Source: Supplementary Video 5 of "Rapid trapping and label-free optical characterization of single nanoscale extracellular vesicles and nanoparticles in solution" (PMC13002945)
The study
The authors built a chip that holds single nanoparticles in liquid using fluid flows driven by an alternating electric field, and images them by interference without labels or surface attachment. The chip is a 15 nm gold film patterned with round holes 15 µm across, spaced 18 µm centre to centre. By design, the flow stagnates at the centre of the unpatterned gold between four adjacent holes, and this is the trapping site.

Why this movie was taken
It belongs to the tests on purified extracellular vesicles (EVs), whose cell source is not given in the main text. There is no fluorescent marker. A 520 nm laser passes through the film, and grey levels show interference between transmitted light and light scattered by a particle. The background has been removed by computation. It is a single panel, with four large circles that are the holes. No clock or scale bar is visible, and the field settings and any on/off switching are not stated for this movie.

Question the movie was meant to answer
How do the image and position of an EV particle behave over time, and does the image carry information about particle shape?

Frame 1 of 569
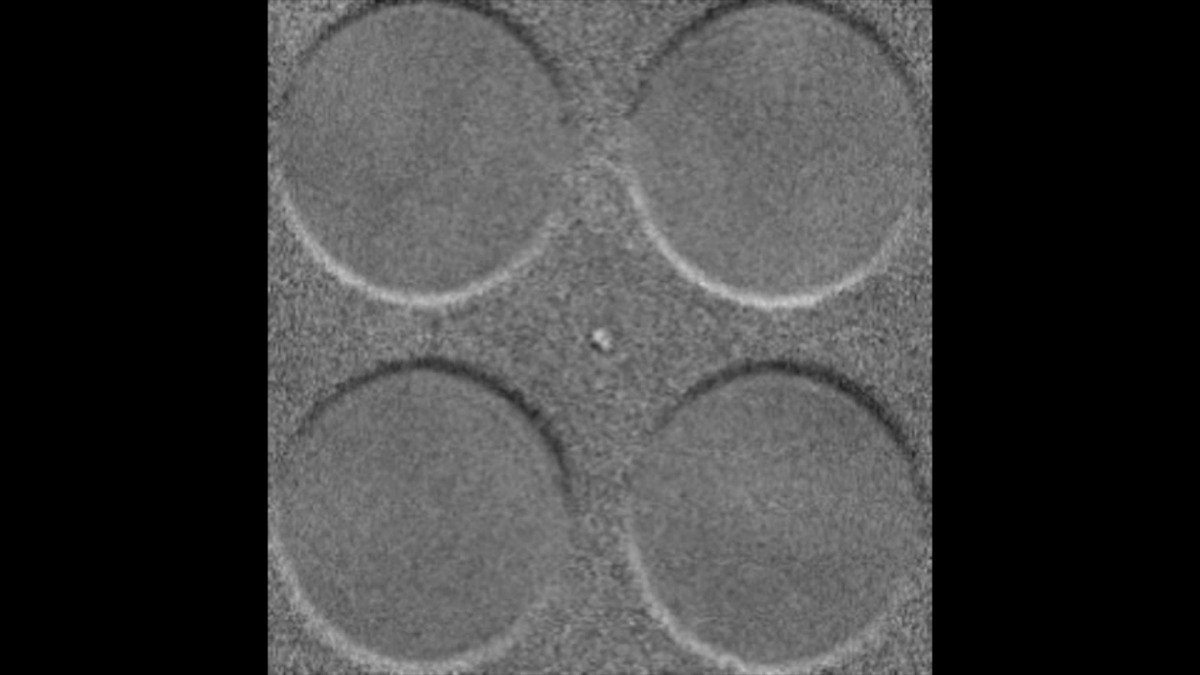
Extracellular vesicles are membrane-bound packets released by cells: a lipid bilayer with proteins around a watery lumen carrying proteins and RNA. They are typically tens to hundreds of nanometres across, and because their refractive index is only slightly above that of water, they scatter weakly. In free solution, Brownian motion would soon carry one out of view. Here the alternating field drives fluid along the gold, and the converging flows should hold a vesicle near the stagnation point without fixing it, leaving it free to jiggle and turn. The movie asks how long and how tightly it stays, and whether its interference pattern reports shape, since an elongated vesicle or a cluster should change its pattern as it rotates.

One particle already occupies the site, within roughly half a micrometre of the centre of the four holes, consistent with trapping, although a single frame cannot exclude adhesion to the gold. Its image is an uneven bright spot with a dark flank. That could reflect an irregular vesicle or a small aggregate, but also height, focus or imperfect background subtraction, which the shaded hole rims suggest. The blurred spot does not give the vesicle's true size, and without a marker its identity as an EV rests on the purified sample.

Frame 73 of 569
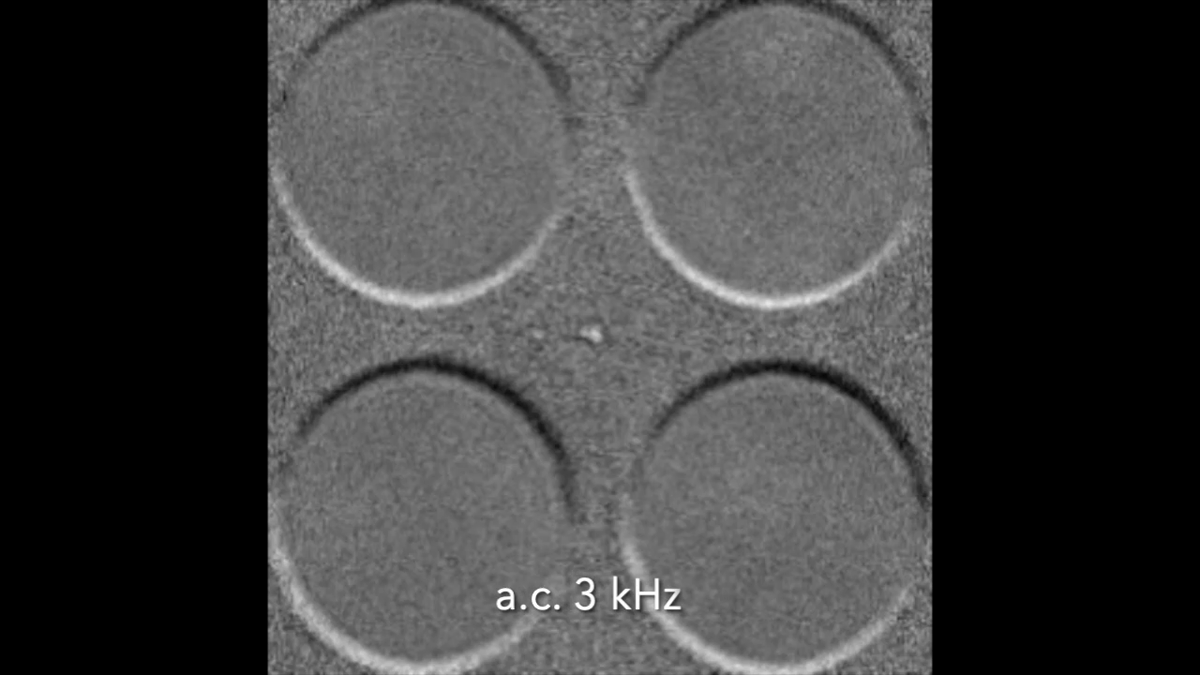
The flow trap holds the vesicle particle while leaving it free to turn. It usually stays within half a micrometre of the stagnation point and is never farther than about 0.7 µm, and its image is elongated in almost every frame from the start while the long axis swings through several directions, now lying roughly level. This weakens the earlier possibility of firm adhesion to the gold, though a flexible tether at one point could look similar. The movie's label now gives the field as 3 kHz; since the particle was centred before the label appeared, its appearance does not show when the field was switched on.

The elongation is far stronger than noise would give a round spot, and a single polystyrene bead trapped on the same kind of chip stays round, so imperfect background removal is an unlikely cause. An elongated vesicle, a small cluster or two vesicles sharing the trap would fit; two beads held at one site also make a pair whose axis swings, and in a related trap two particles were held at 2.5 kHz but one was expelled at 3.5 kHz (PMC10412615). A faint second spot nearly 3 µm to one side is present only in this frame, so it is probably noise.

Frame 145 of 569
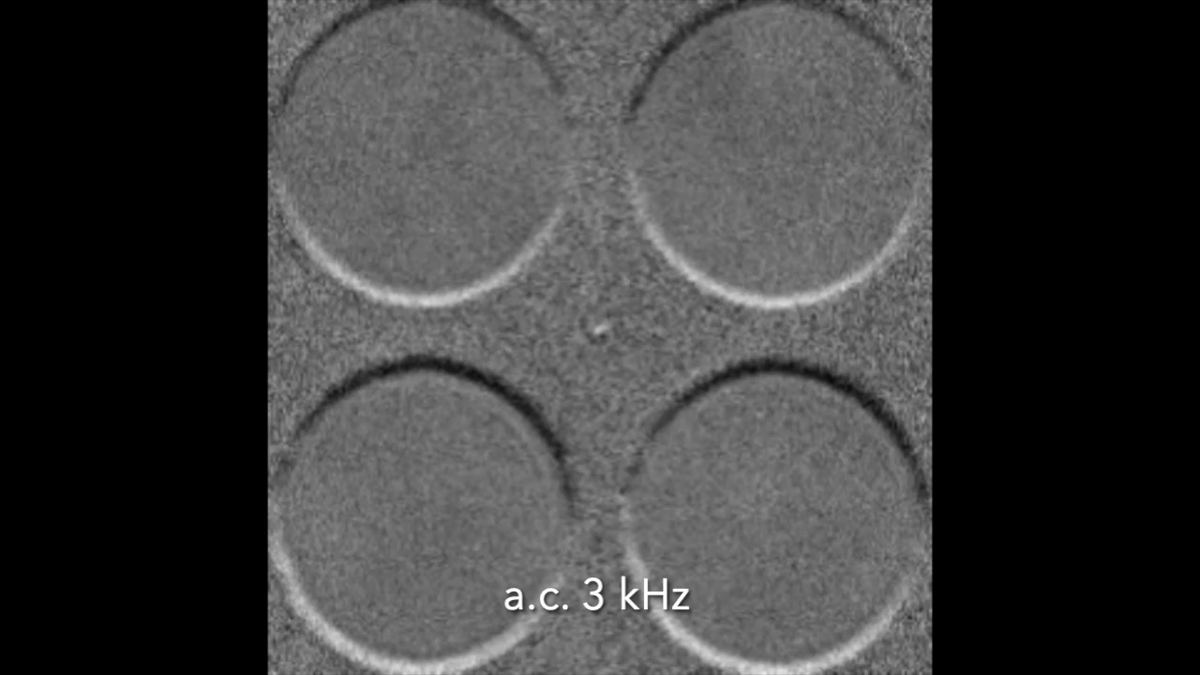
The flow trap still holds the vesicle particle near the stagnation point while leaving it free to turn. It strays no more than about 0.8 µm from the trap centre, and its spread stops growing after roughly ten frames, as expected when fluid drag toward the site cancels its Brownian steps.

Its long axis does not sweep round in one continuous turn. It keeps a direction for about three frames and then loses it, pointing level, upright and to either side many times over, which is how random rotational diffusion behaves; no steady torque from the flow is needed. This turning is slow beside its own jiggling along the gold: a vesicle about 200 nm across that jiggled this much should forget its direction within a frame. A particle several hundred nanometres long, such as a cluster, or two vesicles held loosely side by side, is therefore more likely than one ordinary small vesicle. The core stays bright while the hole rims fade and recover, so background change does not explain the turning, although height changes may alter the pattern's dark flank. The faint second spot does not persist, so it gives no evidence of another captured vesicle arriving.

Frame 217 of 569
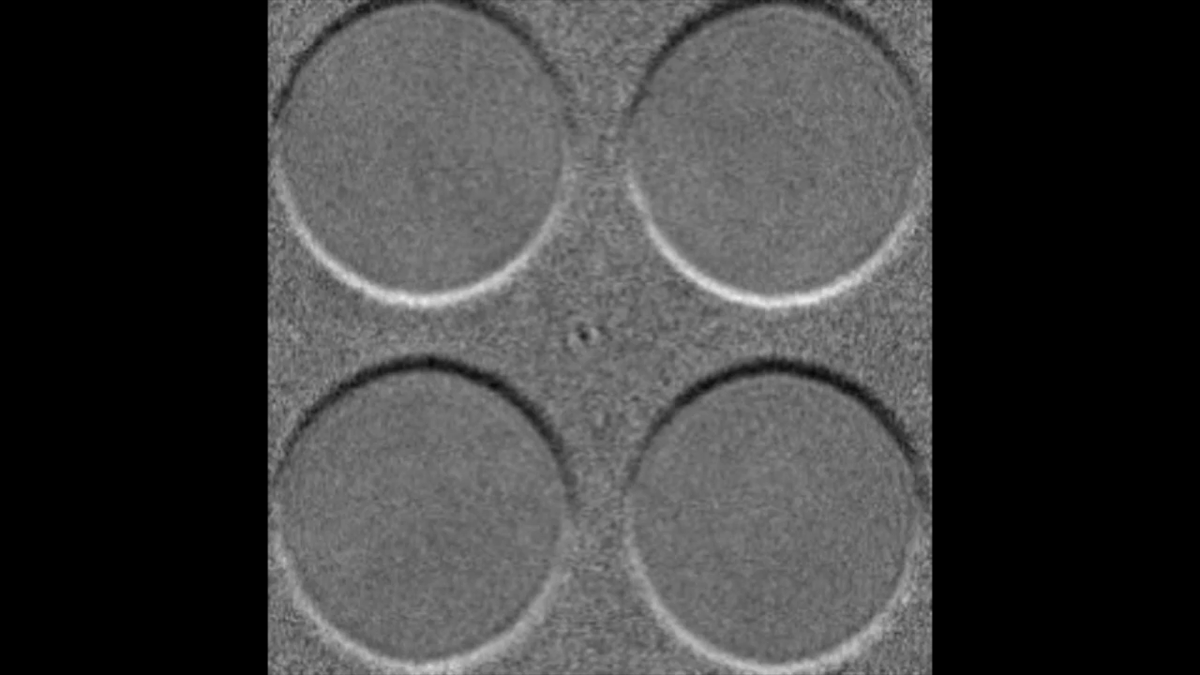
The vesicle particle is probably starting to leave the trap. It stays bright, elongated and centred for most of this interval. In the last ten frames or so it dims to a compact spot, turns inside out into a dark core with a partial bright ring, and drifts to roughly 0.8 µm from the centre of the four holes, the edge of its earlier range. The hole rims keep their polarity, so a global background change does not explain the inversion.

In transmission, the scattered and transmitted waves travel together, so a change of height relative to focus can shift their relative phase and reverse the contrast. In the paper's other recordings of vesicles and beads, held particles are likewise bright and show dark cores with rings once they begin to wander. The steady bright core earlier therefore suggests that the flow held this particle at a nearly fixed height, so turning remains the better reading of its earlier pattern changes. The elongation is lost just before the inversion, which could mean a new orientation or height, or that one of two vesicles has left.

The 3 kHz label fades about 50 frames before the inversion, while the particle stays bright and centred, so its loss does not mark the moment the field was switched off. One small offset cannot by itself prove escape.

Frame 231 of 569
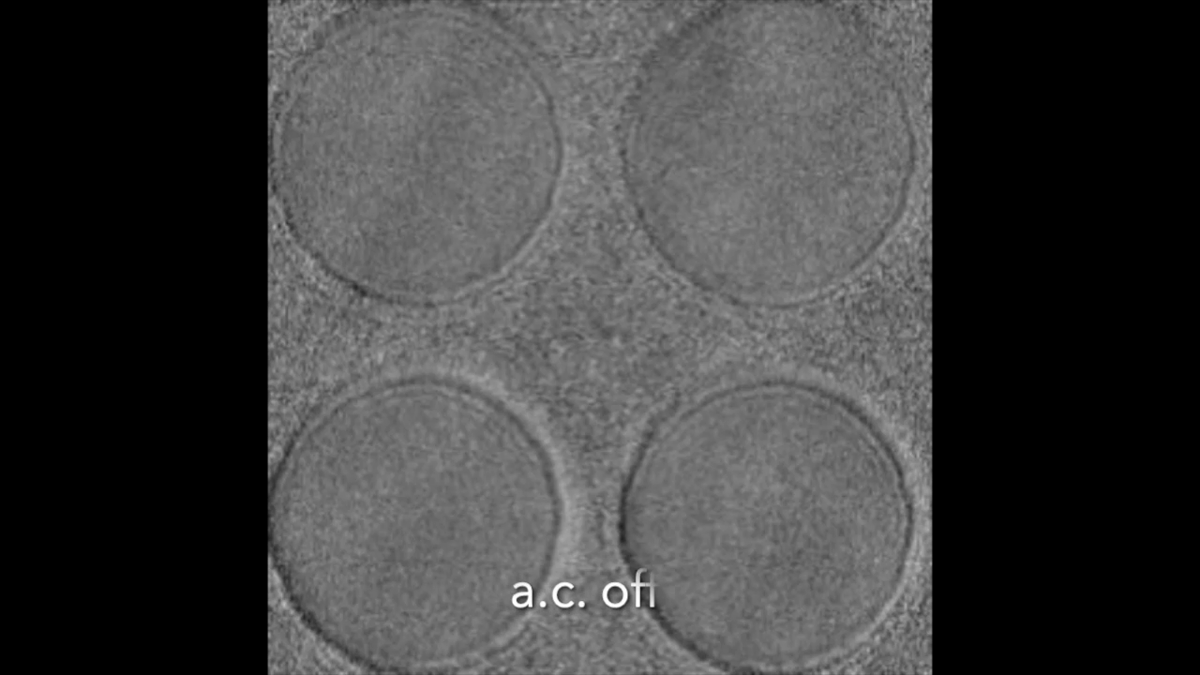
The vesicle particle is leaving the trap by diffusion: the label now reads "a.c. off", and without the field nothing drives the flow that returned it to the stagnation point. At this scale viscous drag stops the fluid almost at once, leaving Brownian motion to carry the particle away. It goes beyond its trapped range, reaching about 1.2 µm from the centre as a dark core in a bright ring. It then weakens to faint marks that shift to roughly 2 µm out before it can no longer be made out in the last frame.

The fading accompanies sideways movement, so the particle is probably diffusing in height as well, out of focus, where weak scattering is lost in the noise. The vesicle need not have broken up. The hole rims were strong while it faded, so their later fading does not explain the loss.

The "a.c. off" caption appears only after the inversion and outward drift had begun, so the field was probably cut slightly earlier and the inversion was the start of release. Departure also argues against firm adhesion to the gold.

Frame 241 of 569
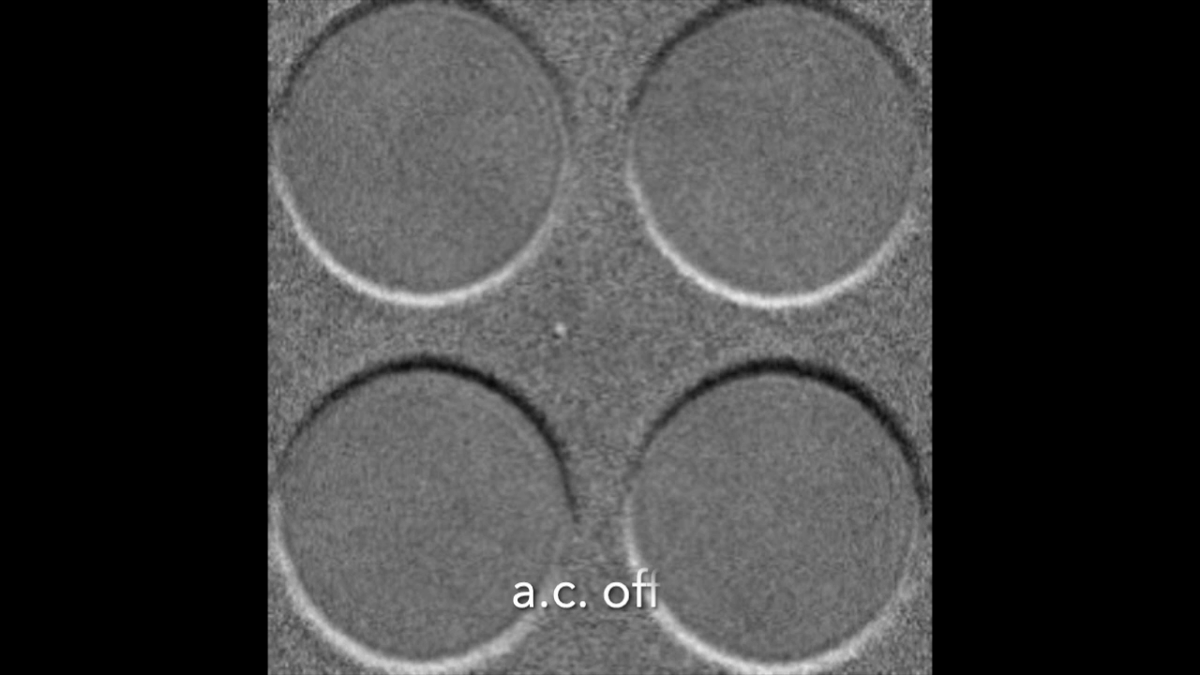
The vesicle particle has probably drifted back into focus by Brownian motion, now that no driven flow restores its position. With the field still labelled off, faint marks about 2 µm from the stagnation point become a small dark core with a bright rim, then a compact bright spot at almost the same distance. That is farther out than the particle strayed while trapped, as expected for free diffusion. The hole rims keep their polarity while the core turns from dark to bright, so background change alone does not explain the flip. The sequence roughly reverses the earlier inversion, supporting movement in height through focus.

The faint marks link the place where the particle faded to the place where it brightens, so this is most likely the same vesicle, although another one cannot be fully excluded at such low contrast. The spot is now rounder and smaller than the trapped image although it is bright and compact again. That could mean an end-on orientation, a different height, or that only one of two trapped vesicles is being followed, so it cannot settle shape.

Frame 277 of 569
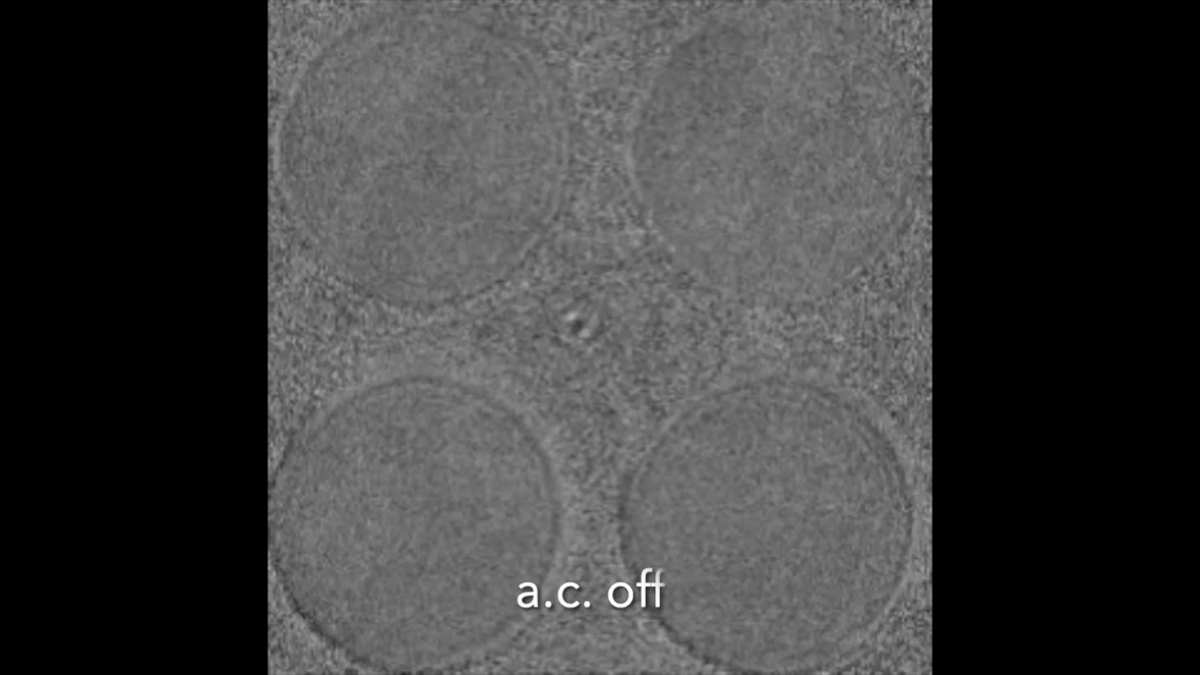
The vesicle particle is probably still diffusing freely, moving both along the gold and in height, with the field labelled off. Its image goes from a compact bright spot to a faint ring, then a dark core with a bright rim. Meanwhile it shifts about 1 µm inward, to roughly 1 µm from the stagnation point. This inward step need not mean trapping has resumed, since Brownian motion has no preferred direction and can carry a particle back by chance. Without a clock, its lingering cannot yield a diffusion rate or size.

The dark core appears under both strong and weak hole rims, so background flicker does not explain this further contrast reversal; passage through focus remains the best reading. The nearly round ring later becomes two uneven bright flanks beside the core. That could reflect turning of a non-spherical vesicle, but changing height and noise could do the same, so shape remains unresolved.

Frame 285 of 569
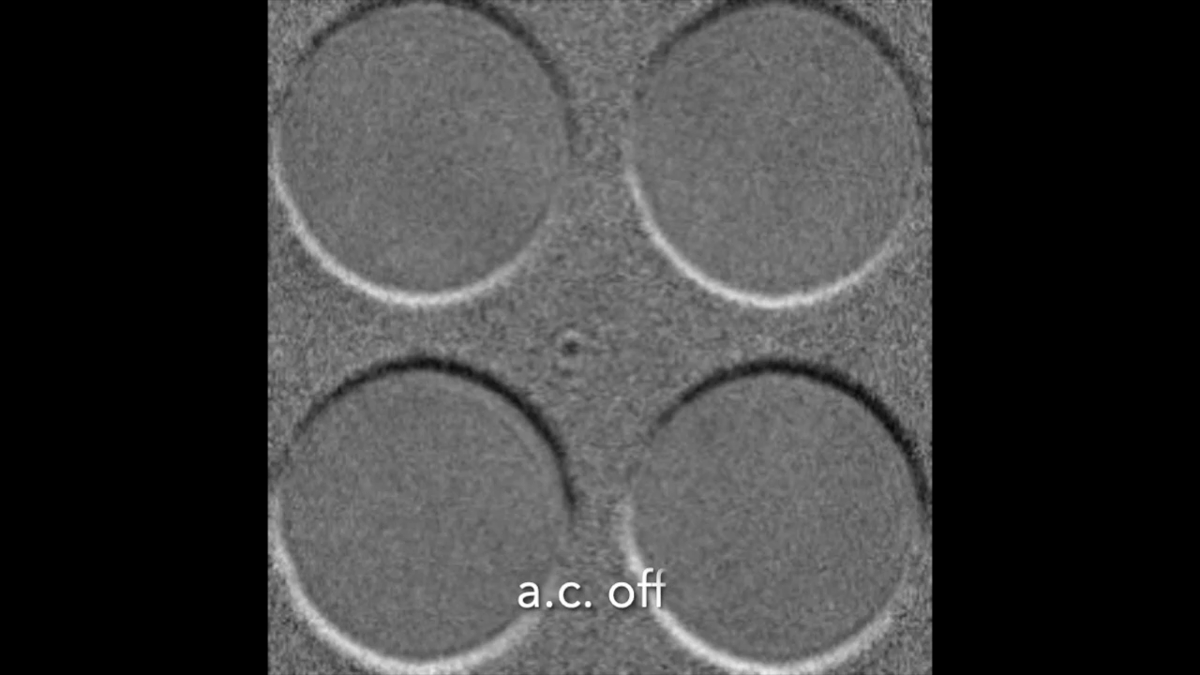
The vesicle particle is still untrapped and has moved about 1.2 µm along the gold, past the stagnation point on one side, ending roughly 1.5 µm from it. Most of its sampled steps point the same way, so a slow residual flow or convection may be adding to Brownian motion, although so few steps could line up by chance. Either way, the earlier inward step did not become a return to the trap, as expected with the field labelled off.

Its core stays dark throughout, so the particle probably remains on the same side of focus, with smaller height changes than before. The hole rims briefly reverse polarity, probably because the chip image shifts slightly against the subtracted background, yet the core does not reverse with them. That supports the dark core being the particle's own interference signal. The two bright flanks shrink to a faint, incomplete ring, which weakens the case for reading them as fixed vesicle shape; orientation, height and noise remain entangled.

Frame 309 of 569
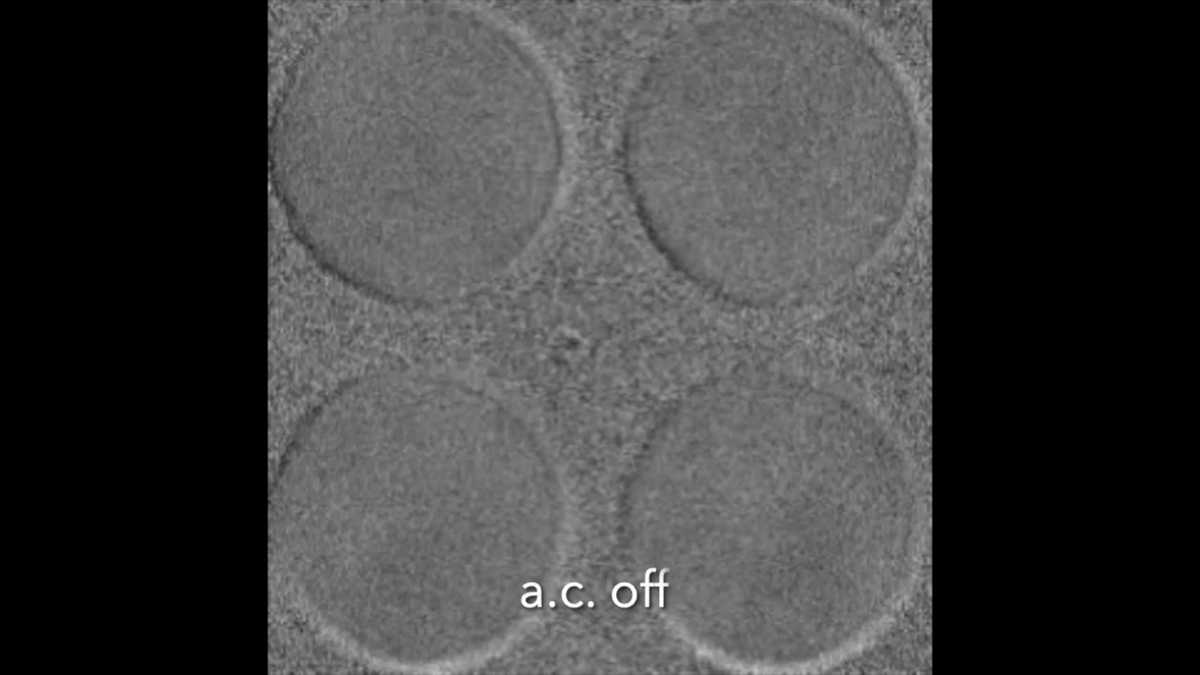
The vesicle particle is still jiggling without the field, but it has stayed in one neighbourhood, wandering about half a micrometre at a spot roughly 1.5 µm from the stagnation point. Its steps reverse direction and sum to little net movement, so the steady residual flow I suggested last time loses support; Brownian motion suffices. A free particle can linger by chance, and drag near the gold would slow it, but weak sticking or a tether is also possible. Such close confinement with the field off shows that a small wander alone is not proof of trapping.

The core remains dark, deepening within a nearly round bright ring, then shrinking and ending as a faint, broken mark. The particle has therefore probably stayed on one side of focus while its height varied. The final fading coincides with a grainier background and reversed rims, so it need not be a real departure. The rounder ring gives no clear sign of elongation, leaving shape unresolved.

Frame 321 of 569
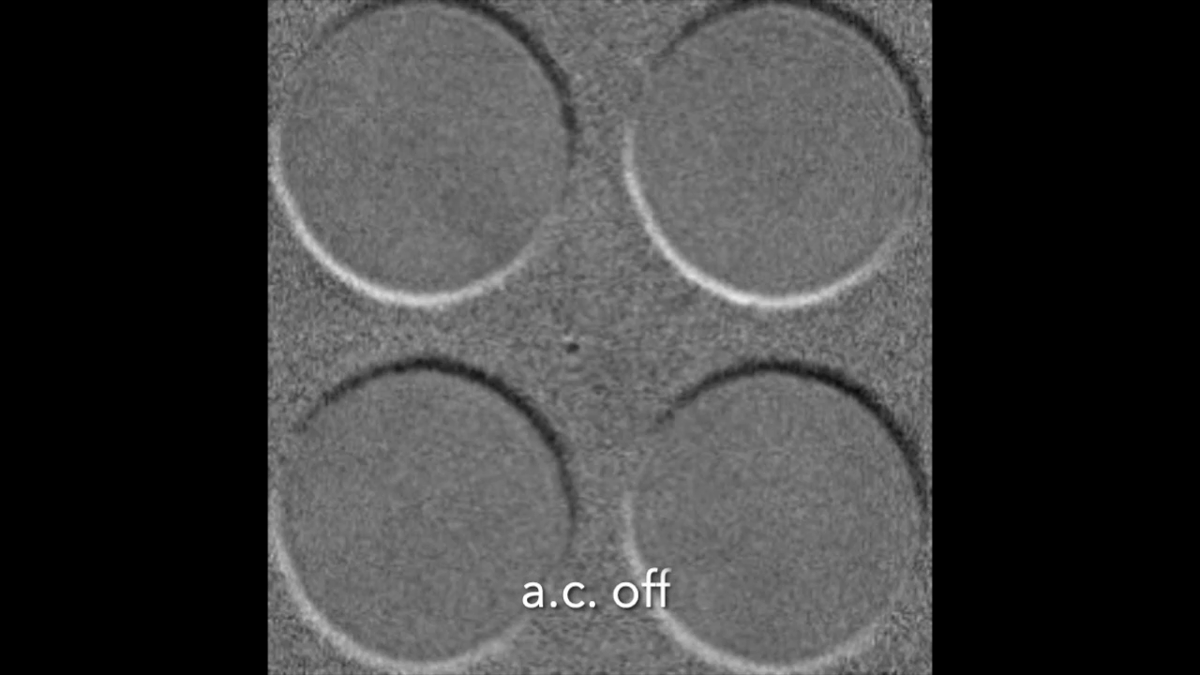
The vesicle particle is still untrapped and has probably moved in height more than sideways. Its dark core fades into a weak mark with small bright flecks, barely above the noise, then returns as a compact dark core within about half a micrometre of where it faded, roughly 1.5 µm from the stagnation point. Return to the same spot favours a single particle passing through a height where its scattered wave gives little contrast. The bright flecks are too faint to establish another full contrast reversal.

The hole rims are similarly strong soon after the fading begins and again at the end, yet the particle is faint in one case and dark in the other. My previous note therefore gave background noise too much weight in that fading. The continued lingering slightly strengthens the case for a flexible tether or hindered motion near the gold, though chance remains possible. The final core is smaller and has little ring, but height could explain this as readily as vesicle shape.

